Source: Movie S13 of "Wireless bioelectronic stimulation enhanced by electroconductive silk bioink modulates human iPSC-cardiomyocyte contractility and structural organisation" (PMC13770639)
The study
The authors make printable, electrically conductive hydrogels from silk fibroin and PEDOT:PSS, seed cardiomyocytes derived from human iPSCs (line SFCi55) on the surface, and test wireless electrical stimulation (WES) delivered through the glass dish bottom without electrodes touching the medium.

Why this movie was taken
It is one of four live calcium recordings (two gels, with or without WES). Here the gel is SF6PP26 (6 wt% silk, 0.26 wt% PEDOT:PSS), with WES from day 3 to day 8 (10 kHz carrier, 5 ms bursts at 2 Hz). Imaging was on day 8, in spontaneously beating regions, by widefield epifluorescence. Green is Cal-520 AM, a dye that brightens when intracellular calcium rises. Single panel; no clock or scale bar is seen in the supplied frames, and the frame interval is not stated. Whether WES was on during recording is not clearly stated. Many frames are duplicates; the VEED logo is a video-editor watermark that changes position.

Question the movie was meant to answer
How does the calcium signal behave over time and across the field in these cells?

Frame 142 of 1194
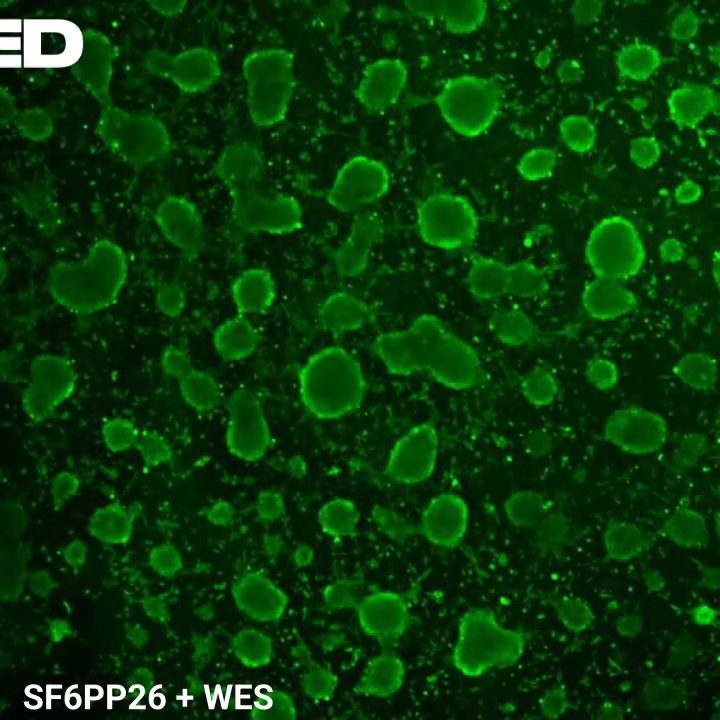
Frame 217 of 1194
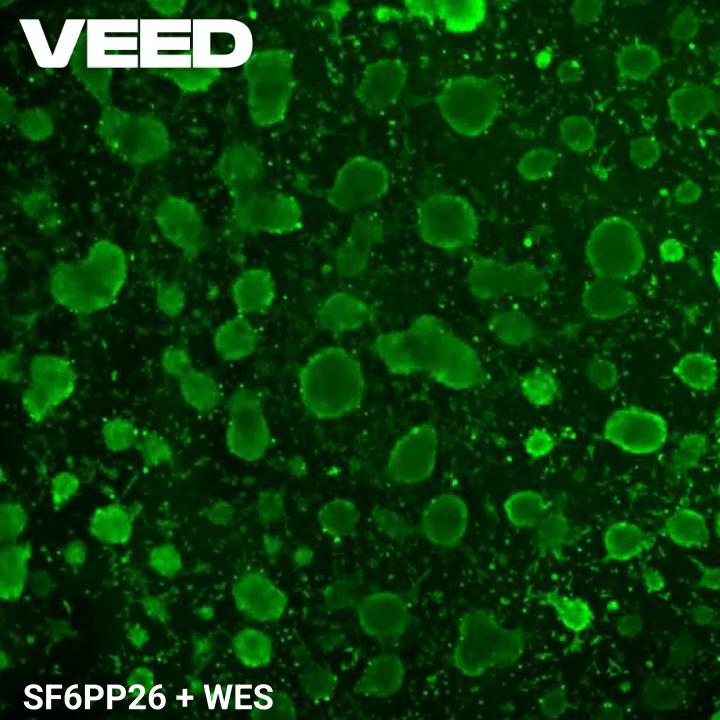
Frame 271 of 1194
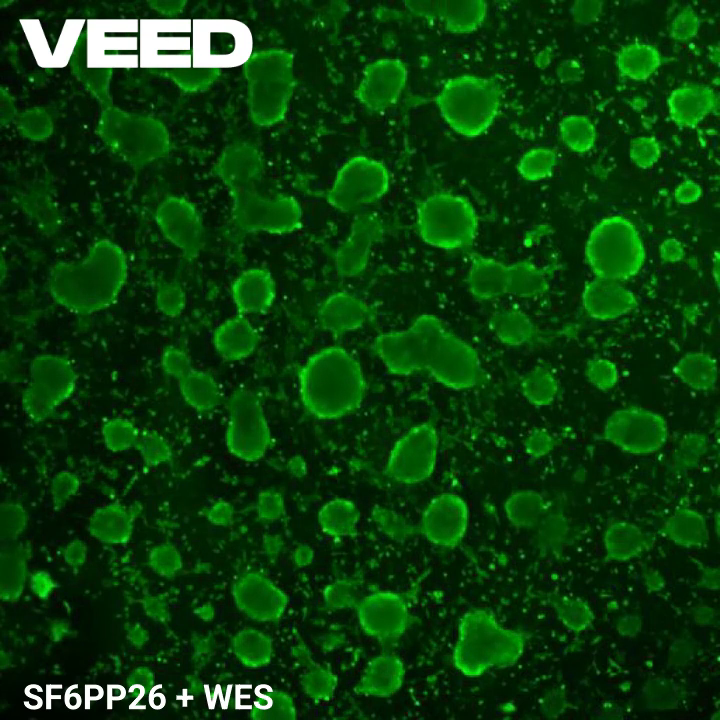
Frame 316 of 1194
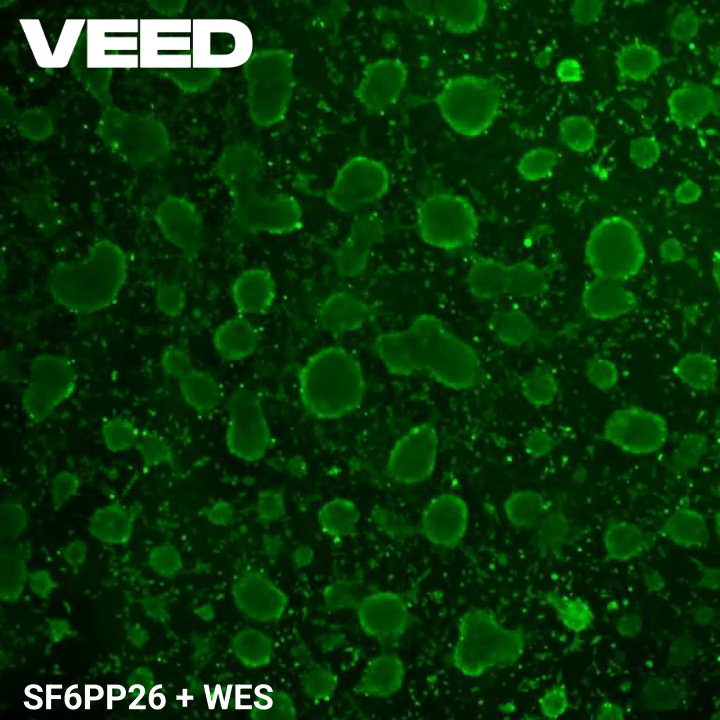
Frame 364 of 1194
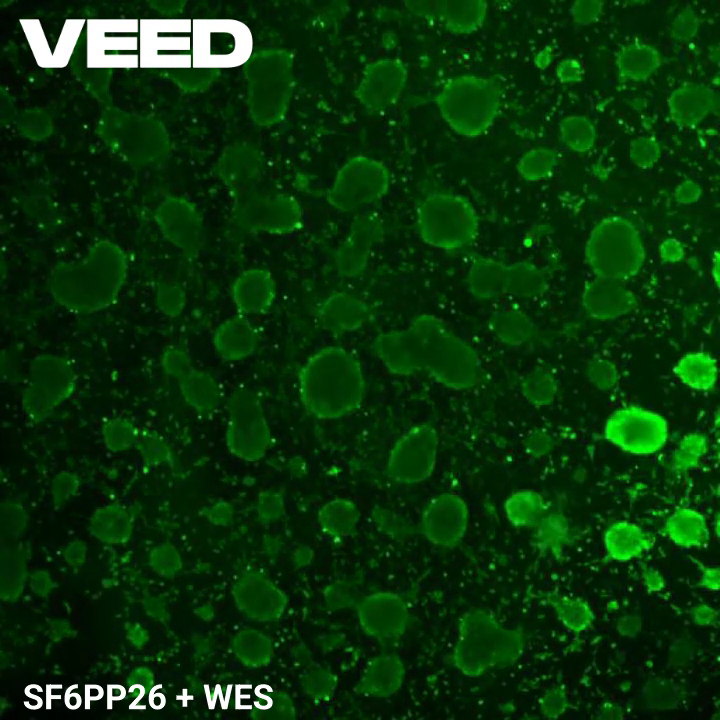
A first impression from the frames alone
Each time the edge pair misses a majority beat, it leads the next one. Seen, from the notes: the pair stays dark in majority transients 1 and 5, leads 2 and 6, and trails in 3, 4 and 7. Both misses are followed by a lead. The miss at event 5 comes early after the pair's late response to event 4, whereas after a longer wait (events 3 to 4, 6 to 7) it follows again. Inference: the pair may be still recovering when the front arrives, so its pacemaker is not reset. It then fires as an escape site and drives the network. This would explain part of the moving start site by a rule rather than random competition. Two instances cannot establish it.

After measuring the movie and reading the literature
Edge heart-cell islands skip early beats, then lead
A pair of beating heart-cell islands at the edge of one movie ignored two passing waves that came soon after their own last beat, and both times they then fired just before the next wave reached their neighbours.

The decisive tests cannot be run on this movie: pacing the network, seeing past the field edge, or watching the pair run undisturbed. The cause below is inferred.

Most islands here share a calcium wave seven times. Two islands on the lower-left edge join only sometimes. They fire at frames 208, 426, 614, 881 and 1052; the nearest network island fires at 80, 210, 415, 599, 756, 883 and 1036. They skip events 1 and 5, come first locally in 2 and 6, and trail by 11-16 frames in 3, 4 and 7. So 2 of 2 misses precede a lead, as the first reader said. In event 2, however, a top-edge group fires earlier, and the pair starts only the lower-left front; event 6 alone begins at the pair.

Time since the pair's last beat separates the outcomes: misses at 137 and 142 frames, follows at 155, 173 and 207. After each miss the pair fires at 265 and 267 frames. The 137 and 265 use a beat before the movie, dated from its decay. Alignment with the network has p 0.0005-0.0007, but 0.0065 with a wider window, and the pair is one of 39 regions, so corrected values run from 0.02 to 0.25. The order alone is 1 in 15.

The simplest reading is a slower pacemaker that early waves cannot reset and late waves capture. Stimulated hiPSC-cardiomyocyte spheroids switch in this way at 0.38-0.71 of the cycle, and this was used to model parasystole (PMC12900431). Here the switch would be at 0.53-0.58, if 266 frames is the free cycle. Fluorescence is nearly at baseline at the misses, so 'too early in its cycle' fits at least as well as 'refractory'.

The main rival is a driver outside the field. An edge spot lags the pair in leads but is slightly ahead in two of three follows. This is not excluded.

The rule is not general. No other movie repeats it in full. One mmc11 island misses only early waves but leads after one of two misses; an mmc11 cluster contradicts the rule; an mmc12 unit shows no separation.

The source text reports delays, velocities and coordination, not misses or leader changes. Its figures, including the traces of Fig. 7F, could not be opened. This is a small example of known pacemaker competition, useful as a caution against reading one propagation direction from such recordings.

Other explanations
1. Off-field driver (0.27). The pair and edge spot (4,659) act as one unit that runs off the frame. Inner and outer columns fire together within about 0.2 frame. The spot lags the pair by about 1.3 frames in leads, is level (within 0.2) in follow 3, and is ahead by 0.5-0.9 in follows 4 and 7. An outside source or a detour could give both the late entry and the leads. Not excluded.

2. Long refractoriness or source-sink block with no own pacemaker (0.08). Explains misses and slow entry; the leads still need a source.

3. Chance (0.09), including an independent oscillator that happens to align. Uncorrected p 0.0005-0.0065; corrected for 39 regions 0.02-0.25; order alone 1/15.

4. Imaging artefact (<0.01). Duplicates shift onsets by about 2 frames; traces show no focus change or splice; the watermark is away from the pair.

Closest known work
PMC12900431 (opened), nearest: phase resetting in hiPSC-CM spheroids. Same: early stimuli do not advance the next beat; stimuli after a discontinuity (0.38-0.71) do; a slower focus with this rule and conduction delay gives modulated parasystole. Differs: optogenetic stimulation of spheroid pairs and patient ECGs. Left as new: only a spontaneous candidate example between islands in one culture.

PMC4452796 (opened): neonatal rat monolayers whose initiation site changes between beats (1.3-2.8 sites). Same: a moving leader, linked to weaker coupling. Differs: no miss-then-lead rule in the passages read.

PMC8178324 (abstract only): clusters need not follow the fastest cell. PMC12666964 (abstract only): clinical parasystole with entrance block and fusion beats.

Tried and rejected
Pair as sole leader of event 2: a top-edge group fires first. Subthreshold rise during misses: empty gaps rise about as much. Monotonic recovery delay: 11, 15, 16 run the expected way, but 15 v 16 is within error.

General rule across islands: tested in all regions with at least one miss. In the main movie only the pair and its edge spot, one unit, pass. In mmc11 (428,116) passes; a group near (70-147, 290-393) and (310,25) pass with the 20-frame window, but drop out at 30 frames (for the group, its 'miss' is a late follow at about +22). Main regions (684,25) and (639,60) and mmc11 (492,51) show an event-1 'miss' only because the watermark covers them. mmc12 (81,72) fails. The mmc11 (637,282) cluster contradicts the rule.

Absolute time: frame rate not verified, so frames only.

